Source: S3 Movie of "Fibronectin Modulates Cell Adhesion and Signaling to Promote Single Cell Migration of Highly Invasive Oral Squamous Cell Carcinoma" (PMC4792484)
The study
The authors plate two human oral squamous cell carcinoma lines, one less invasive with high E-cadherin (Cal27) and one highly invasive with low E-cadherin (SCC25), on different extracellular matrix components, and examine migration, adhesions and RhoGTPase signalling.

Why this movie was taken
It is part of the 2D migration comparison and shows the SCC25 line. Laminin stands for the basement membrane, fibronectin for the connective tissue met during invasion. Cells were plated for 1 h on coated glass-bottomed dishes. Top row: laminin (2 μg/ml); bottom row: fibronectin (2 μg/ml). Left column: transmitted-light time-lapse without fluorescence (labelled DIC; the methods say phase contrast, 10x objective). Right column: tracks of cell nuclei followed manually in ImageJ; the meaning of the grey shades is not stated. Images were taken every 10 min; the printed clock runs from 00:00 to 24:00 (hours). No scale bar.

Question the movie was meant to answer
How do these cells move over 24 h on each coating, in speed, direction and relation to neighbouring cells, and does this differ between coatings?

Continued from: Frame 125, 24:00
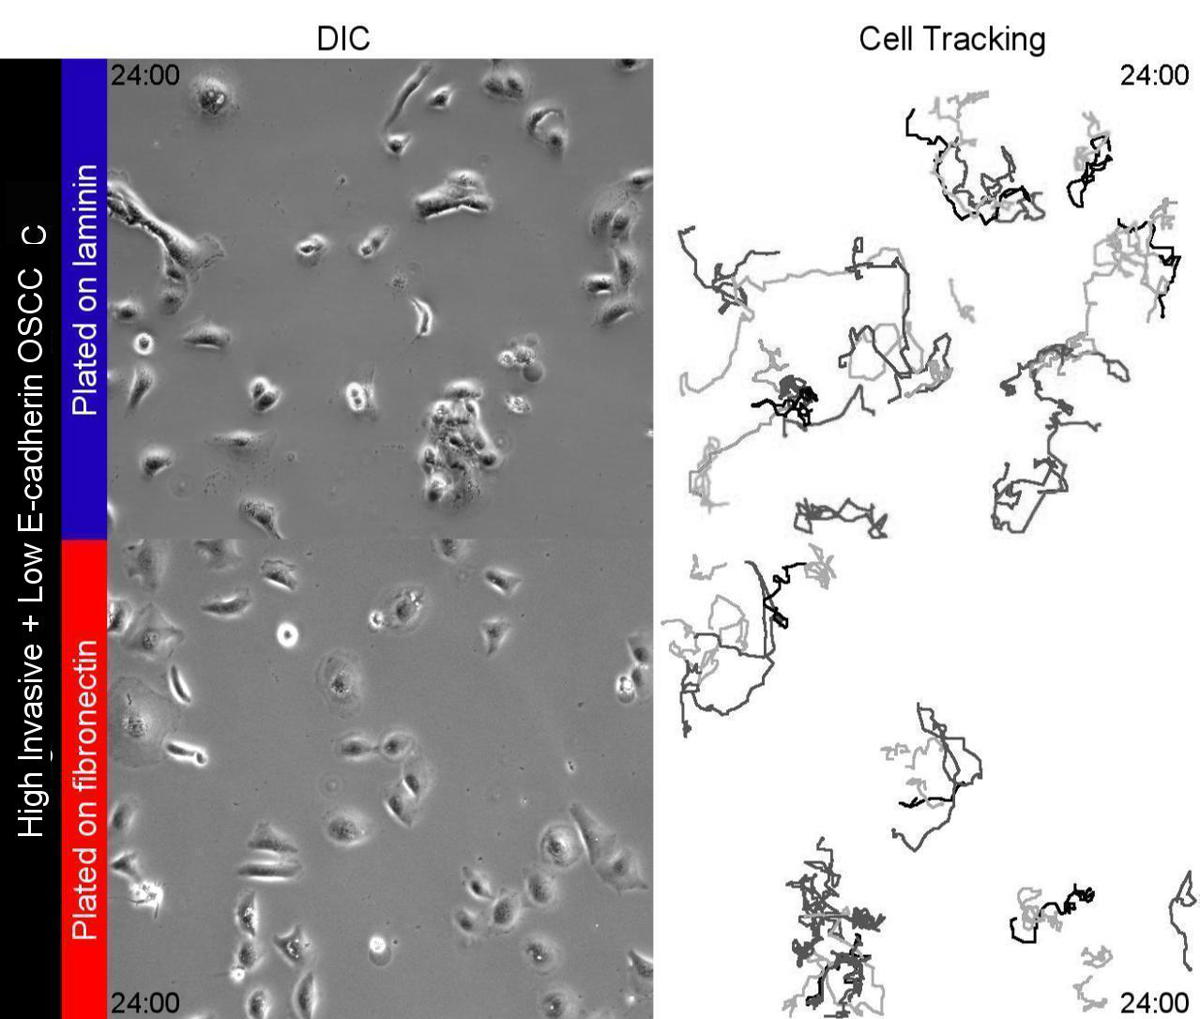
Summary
SCC25 cells attach through integrins, spread, then crawl once actin protrusion at one edge and myosin contraction at the rear give them polarity. At 00:00 many fibronectin cells already had a radial lamella while most laminin cells were round; laminin cells had largely caught up by 01:00. By 03:40 broad-fronted crescents crawled on both coatings, some on laminin leaving beaded threads or footprints. On fibronectin, one crescent followed a long smooth arc past three spread neighbours, stalled against a fourth from 11:00 to 13:00, then slowed, rounded up at 19:20 and divided by 22:00. Many radially spread cells barely travelled. Division added neighbours on both coatings, and rounding interrupted crawling.

On laminin, packed cells advanced together from about 10:20 to 14:00 by two to three cell widths; that cluster then stayed put and compact, gaining cells by capture through 24:00. A smaller sheet also moved together between 15:20 and 18:40, while other groups loosened by 15:20. By 24:00 a laminin group extended a lamella-led strand. On fibronectin, lasting contacts joined only two or three cells, often sisters. Residual cadherins probably help hold such groups together, though no junction or signalling protein was imaged.

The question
The movie answers partly. Relation to neighbours differs most: laminin shows packed groups with joint movement lasting hours, whereas fibronectin cells travel singly or rest in small contacts. Those contacts are not always brief: one sister pair stays bridged for nine hours, and one spread pair touches from 03:20 until a partner divides at 19:00. Many laminin cells are solitary, and the marked cluster stalls after 14:00, so grouping is not the same as collective migration. In the companion movie, high-E-cadherin Cal27 cells form far larger islands on laminin, though many were already clumped at plating. Direction is mixed: the smoothest long path is on fibronectin, where other work also describes SCC25 as single and directionally persistent, depending on αvβ3 (PMC5402964), but tangled tracks occur on both coatings. Typical tracked steps are about equal; after 12:00 the longest are somewhat longer on laminin. One field per coating, no scale bar, and tracks that stop at mitosis or the field edge prevent a firm comparison of speed.

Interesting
First, crawling laminin cells leave speckled footprints and beaded threads (03:40). These may be torn retraction fibres, possibly bearing migrasomes, whose formation in other cells depends on matched integrin and matrix (PMC5674152). I am fairly sure of the shed material, unsure of its role. Test with membrane and integrin labels plus TSPAN4 imaging, and score whether cells turn along old footprints.

Second, division sometimes looks error-prone. An unusually large fibronectin cell splits into three bodies at 01:40, then leaves two unequal daughters; the larger stays very flat and hardly travels through 24:00, so it could be polyploid. On laminin, another cell stays round for over two hours, then blebs and re-extends without clear daughters. Confidence is moderate for the first, low for the second. Image labelled histone, tubulin and centrosomes, and measure DNA content.

Third, a fibronectin sister pair keeps a narrow bridge with a dark central dot from 15:40 to 24:00, while other daughters there part within a few hours. Delayed abscission could hold cells together without cadherin. I am confident of the link, not its nature. Label midbodies and cadherins, and cut the bridge to see whether the sisters separate.

